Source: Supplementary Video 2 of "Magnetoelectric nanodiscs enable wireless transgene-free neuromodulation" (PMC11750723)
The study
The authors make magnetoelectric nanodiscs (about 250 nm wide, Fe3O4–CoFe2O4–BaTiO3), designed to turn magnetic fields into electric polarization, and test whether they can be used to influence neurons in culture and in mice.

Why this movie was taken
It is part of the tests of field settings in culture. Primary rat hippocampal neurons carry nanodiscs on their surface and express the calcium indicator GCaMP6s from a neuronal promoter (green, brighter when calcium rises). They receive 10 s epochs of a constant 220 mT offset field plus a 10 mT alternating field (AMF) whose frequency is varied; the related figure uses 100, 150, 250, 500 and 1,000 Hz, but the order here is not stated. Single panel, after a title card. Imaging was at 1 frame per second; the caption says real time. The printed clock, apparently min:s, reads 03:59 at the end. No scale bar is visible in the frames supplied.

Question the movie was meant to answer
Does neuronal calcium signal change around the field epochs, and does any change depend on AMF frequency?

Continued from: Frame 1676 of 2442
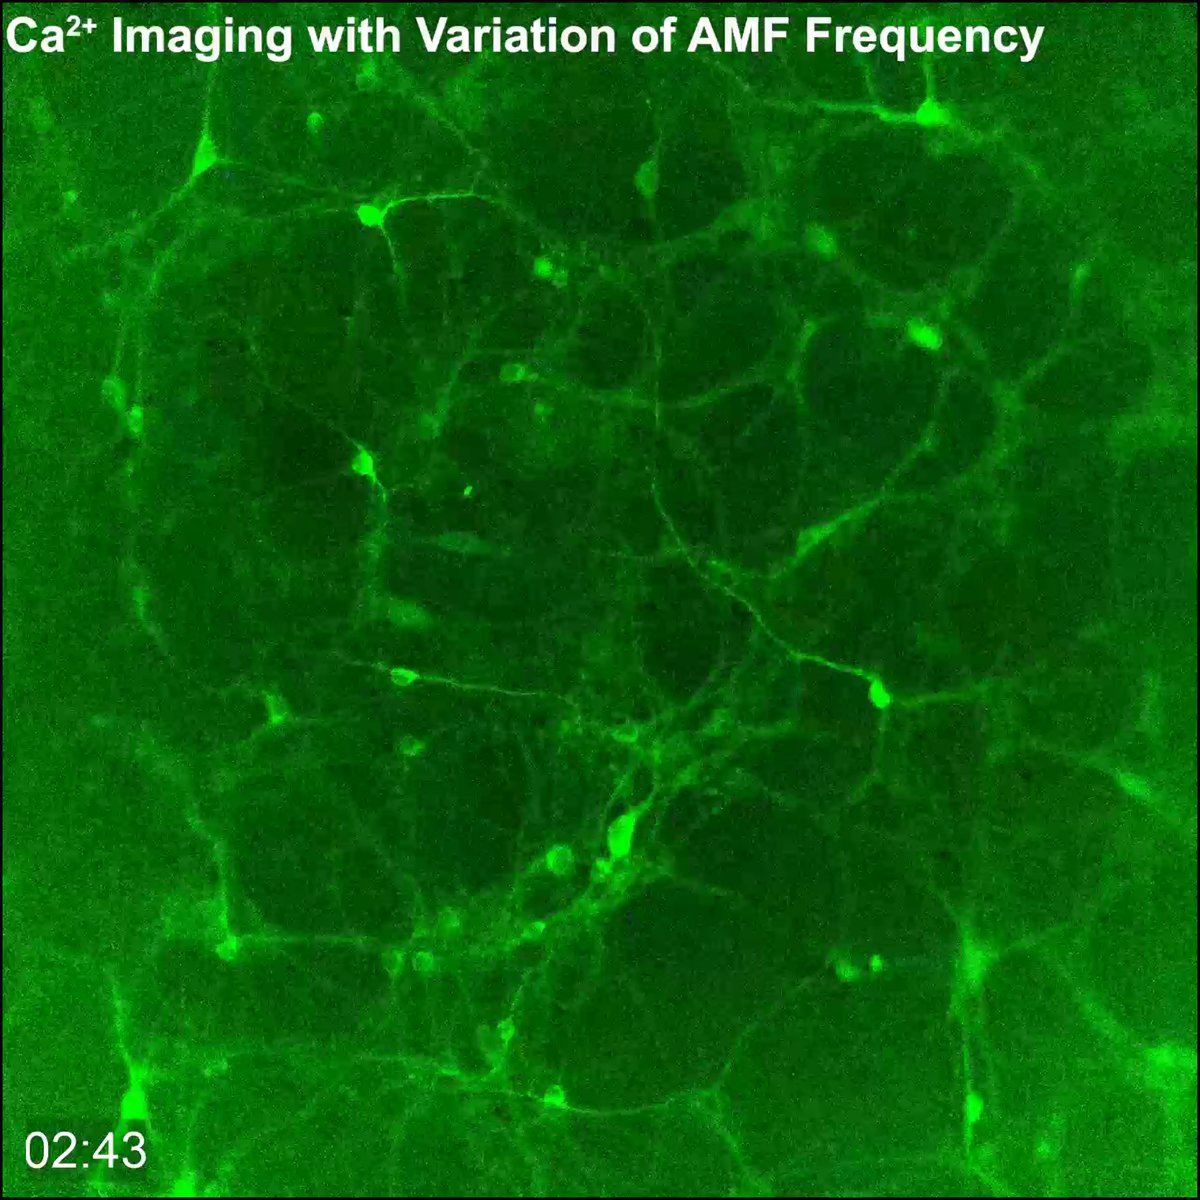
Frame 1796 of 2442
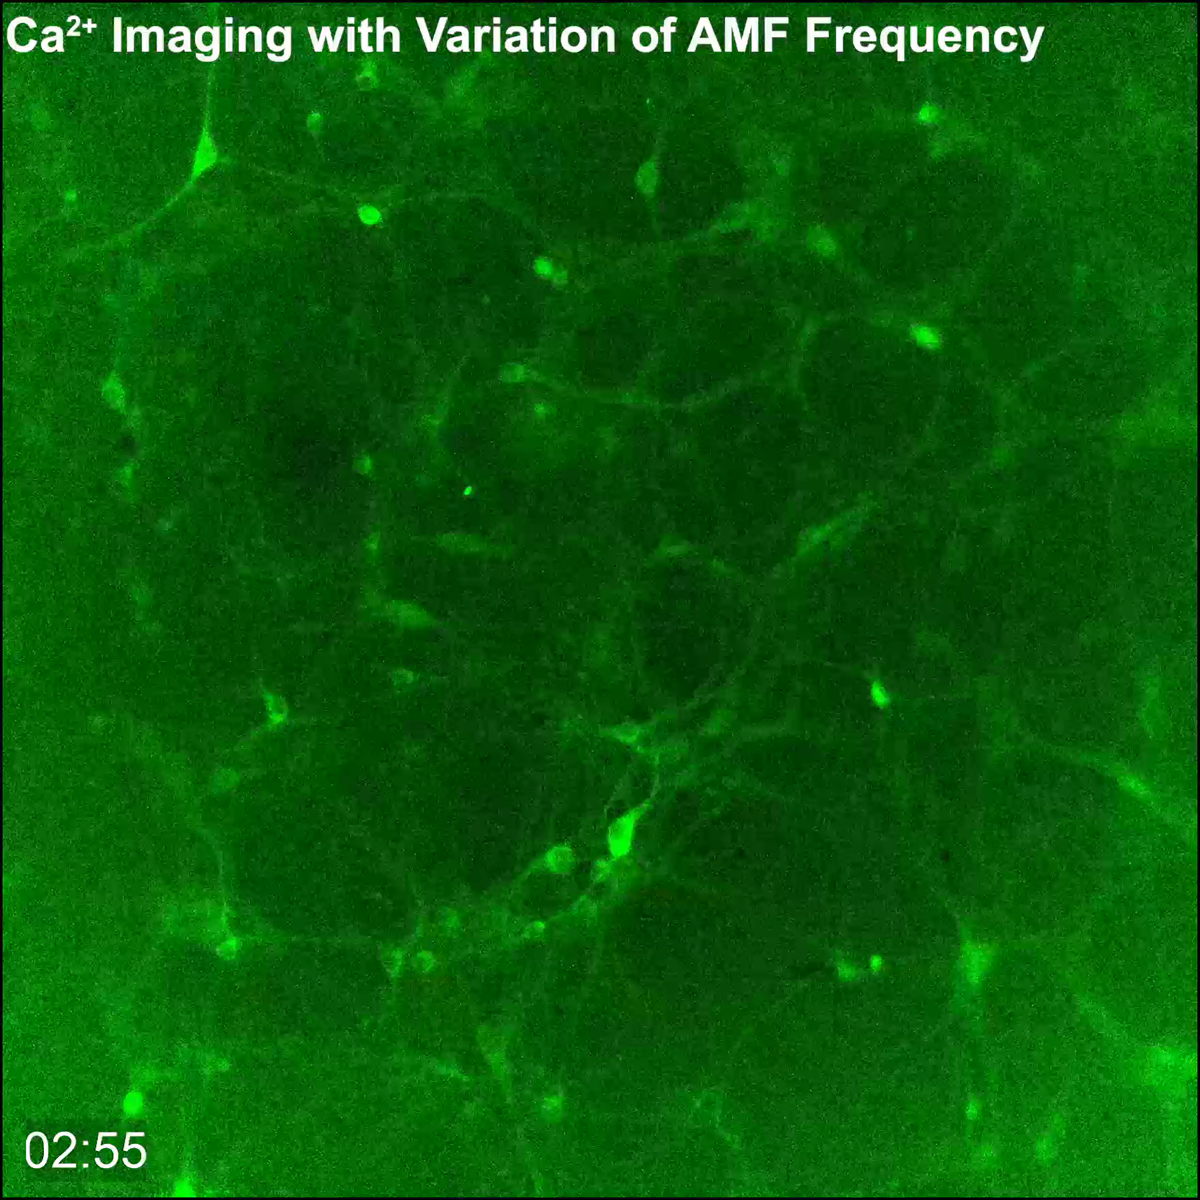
The network clears its third burst and then fires a fourth, seven seconds later and almost ten seconds after the 500 Hz field ended. GCaMP6s fades from the processes by 02:49, jumps again at 02:50 with no field marked, and has mostly decayed by 02:55, as calcium is pumped out.

Membership overlaps but shifts. The upper-left neuron, modest in the third burst, now fills its branches strongly; its rounded neighbour and the neuron right of centre fire again, while the small neuron below that pair brightens less than before. Recurrent synapses probably ignite each burst, while uneven recovery from synaptic depression and afterhyperpolarization may decide which cells join.

A single rebound at field offset would not readily explain this repeat. A lingering rise in excitability, from the field or accumulated exposure, could, but spontaneous networks also cluster bursts. Bursts now come closer together than before; whether that persists before the next epoch matters.

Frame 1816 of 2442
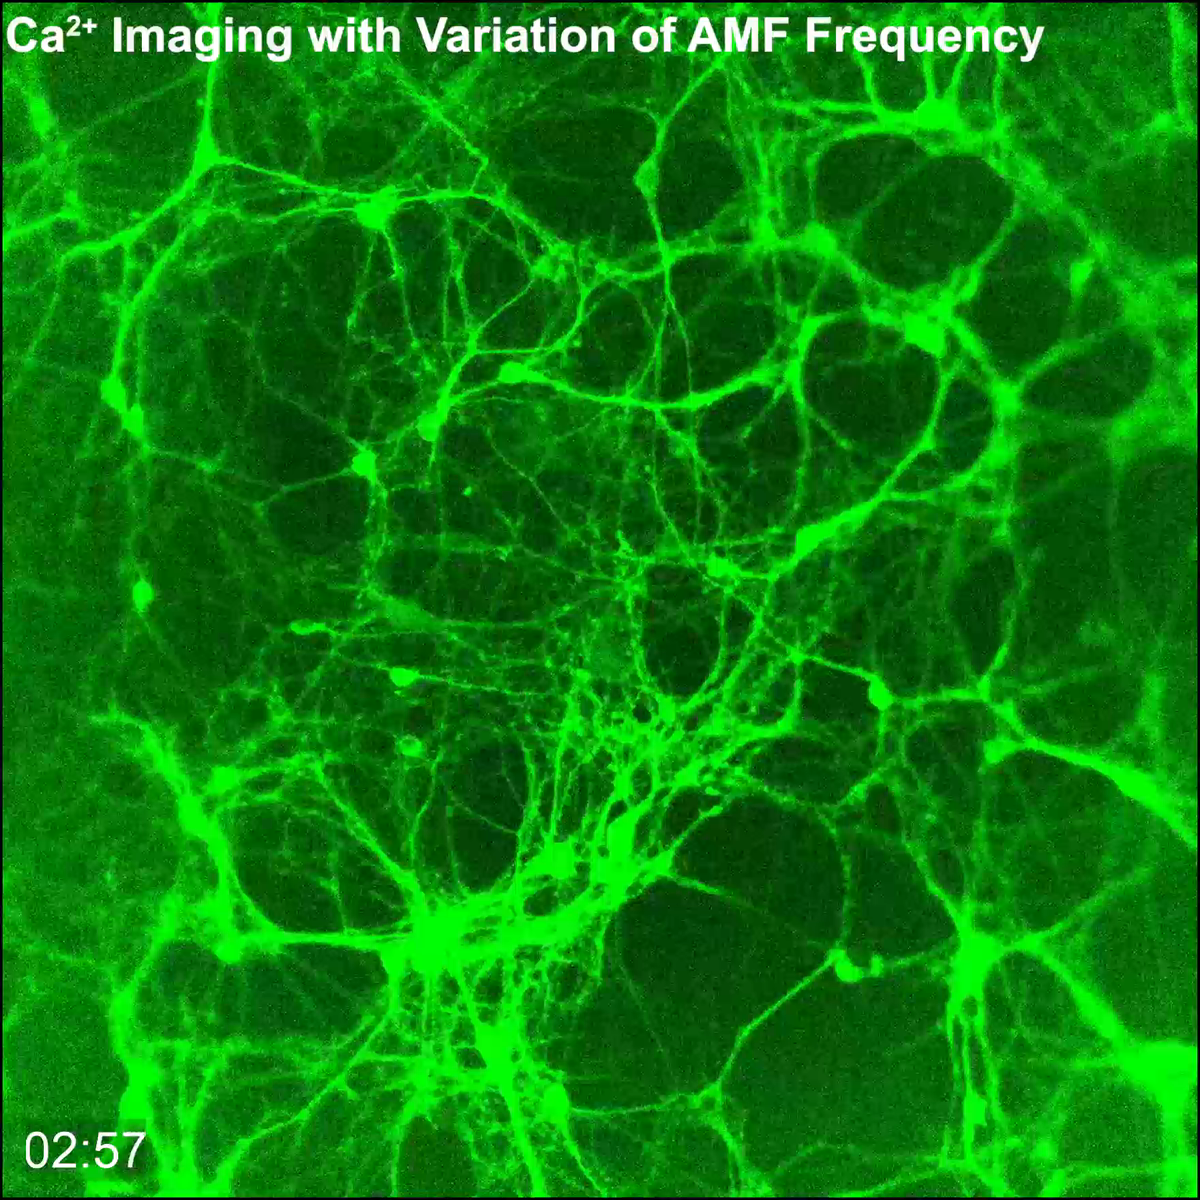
The network escalates from scattered bursts into a culture-wide discharge, with calcium flooding nearly all visible neurons and their finest processes. GCaMP6s rises at 02:56, about six seconds after the fourth burst began, and climbs much further by 02:57. This two-step growth suggests sustained firing rather than one brief volley. Recurrent glutamate synapses probably re-excite cells faster than inhibition or synaptic depression can stop them, with NMDA receptors and voltage-gated channels prolonging calcium entry.

A small bright speck and the open areas between bundles brighten little, so increased illumination is unlikely. Many previously faint neurites do carry sensor; they had simply been low in calcium. The rounded central neurons join in fully, which weakens my idea that incomplete recovery was limiting membership. Even the tapered central neuron brightens, up to the display's ceiling, so it is a live participant rather than an inert bright body.

No field is marked, and the 500 Hz epoch ended about 16 seconds ago, so direct drive by the nanodiscs does not fit. Delayed or cumulative excitability, or spontaneous escalation, remains possible; without an unexposed control, this recording cannot separate them.

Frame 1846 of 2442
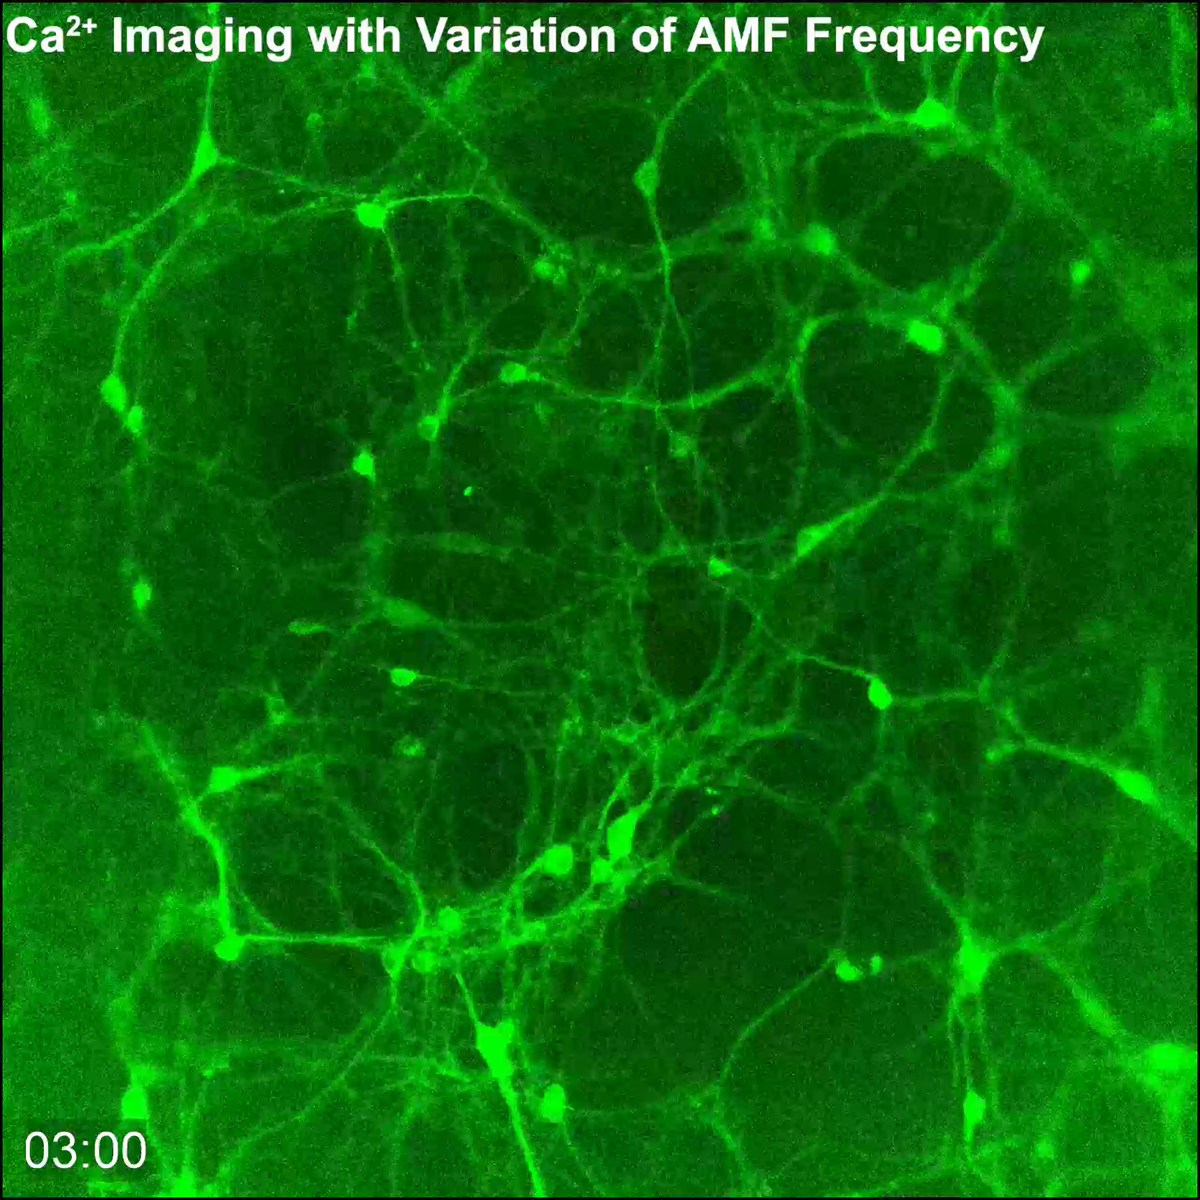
The network shuts off its culture-wide discharge and begins clearing the calcium. GCaMP6s is as high at 02:58 as at 02:57, with a few neurites still gaining, then drops by 02:59 and further by 03:00, so most firing had probably stopped around 02:58. Depleted synaptic vesicles, calcium-activated potassium channels and GABA inhibition are the usual brakes, but none can be identified here.

The fine neurites empty first: by 03:00 they keep about 40% of their gain, against roughly 60% in cell bodies, so the dense mesh among the central neurons fades while bodies, including the rounded central ones, and some thick dendrites stay bright. This supports the idea that membrane-rich thin processes clear calcium faster, although the brightest bodies saturate the display and hide their own decline.

This rapid recovery argues against lasting calcium overload or torn membranes as the cause of the surge. No field is marked, so its trigger remains open; residual calcium and a recently exhausted network would both complicate the reading if the next epoch comes soon.

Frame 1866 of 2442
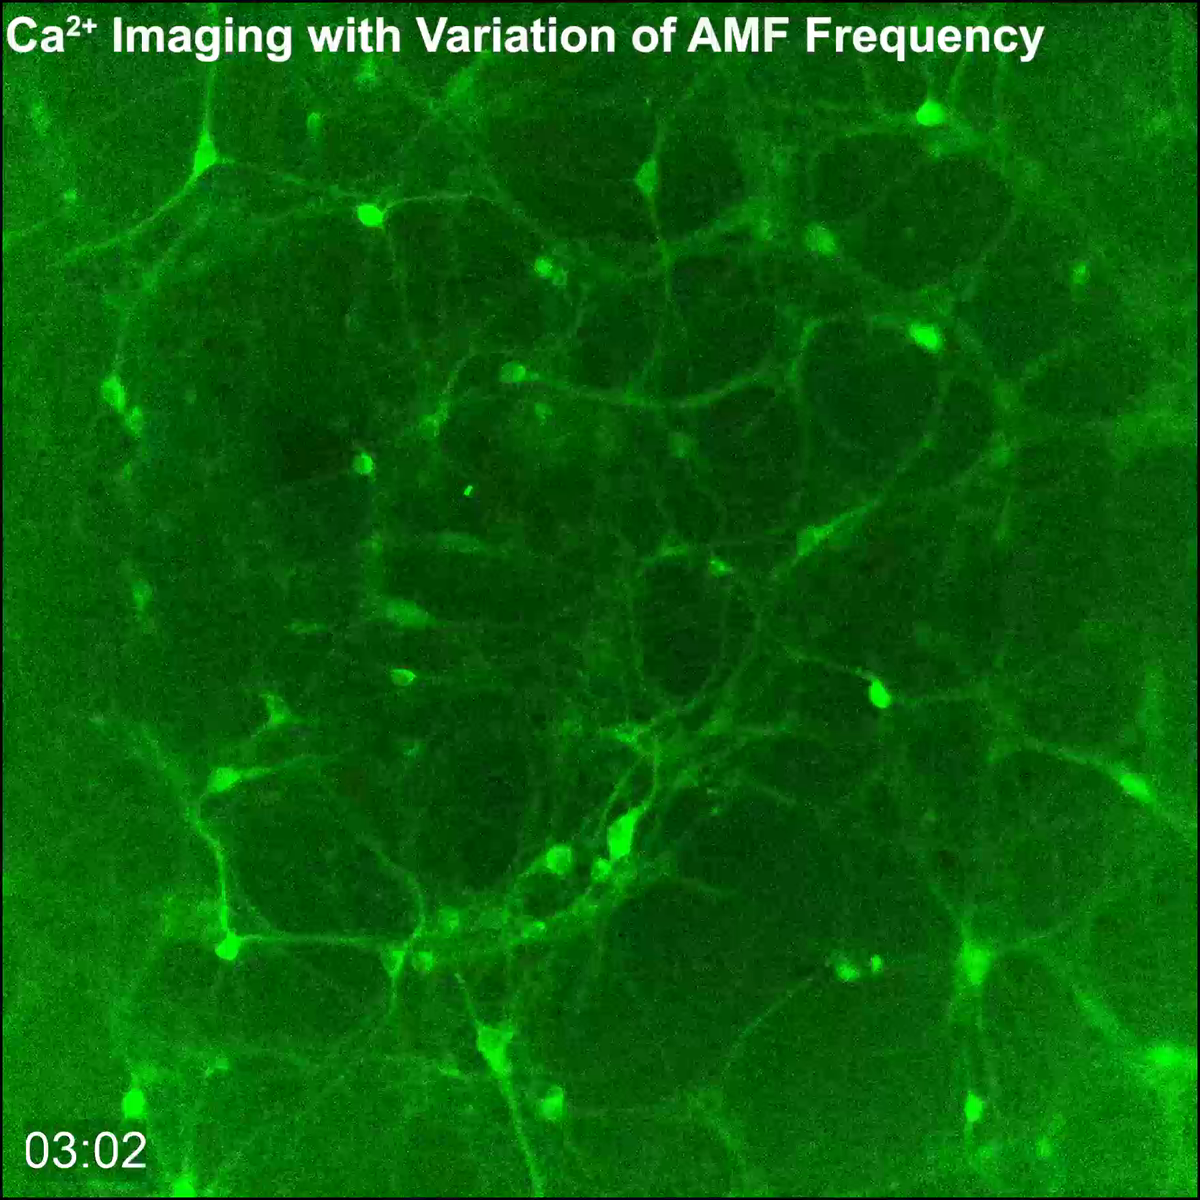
The neurons keep pumping out the calcium from their culture-wide discharge, and recovery now reaches the cell bodies. GCaMP6s fades stepwise at 03:01 and 03:02 with no renewed burst: the fine mesh among the central neurons has largely dropped from view, and the multipolar neuron below that cluster dims in its soma and thick dendrite. Small rounded cells along the bundle regain a bright rim and dimmer middle, as the cytoplasmic signal stops swamping the nucleus.

This somatic decline supports clearance running from thin processes to bulky bodies, probably because somata have less membrane per volume, with mitochondria perhaps buffering and slowly returning some of the load. The tapered central neuron stays bright, as it was before any field.

The discharge was therefore self-limiting, and membranes and pumps seem to work normally afterwards. Some somata still hold signal, so an epoch within the next few seconds would meet a network only partly reset, with synapses possibly still depressed.

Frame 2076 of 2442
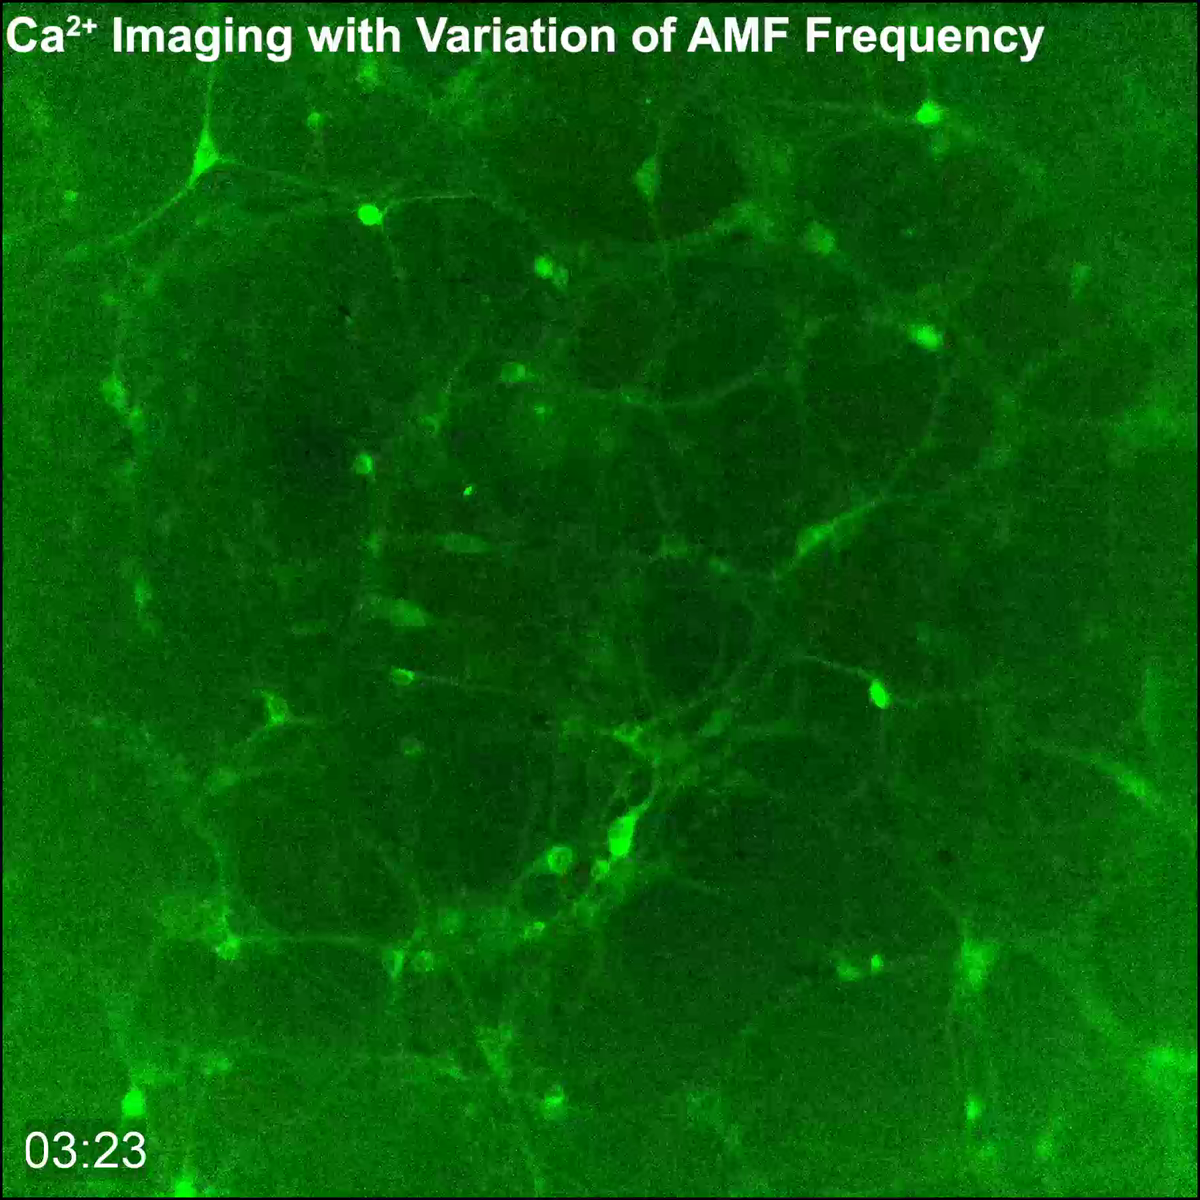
The network returns to rest after its great discharge, then bursts while a field is on, the first network burst during any epoch. A small burst had already come without a field at 03:06–03:07, in the neuron right of centre, the elongated cell above it and the small cell below the upper-left pair, so the culture was firing again within ten seconds of the discharge. The 1,000 Hz field comes on at 03:10, and GCaMP6s stays low to 03:17. At 03:18 calcium jumps in the upper-left neuron and its long branches, its rounded neighbour, the neuron right of centre, and a cell in the lower bundle with its dendrite. A second wave follows at 03:20, as the field ends.

If the nanodiscs depolarized membranes strongly on every cycle, spikes should follow onset almost at once. This burst comes eight seconds in, so slow build-up of excitability, tipping recurrent synapses into a volley, fits better. Its participants also fire in field-free bursts only seconds apart, so coincidence remains just as open.

By 03:23 dendrites have mostly emptied, while a few somata still hold calcium.

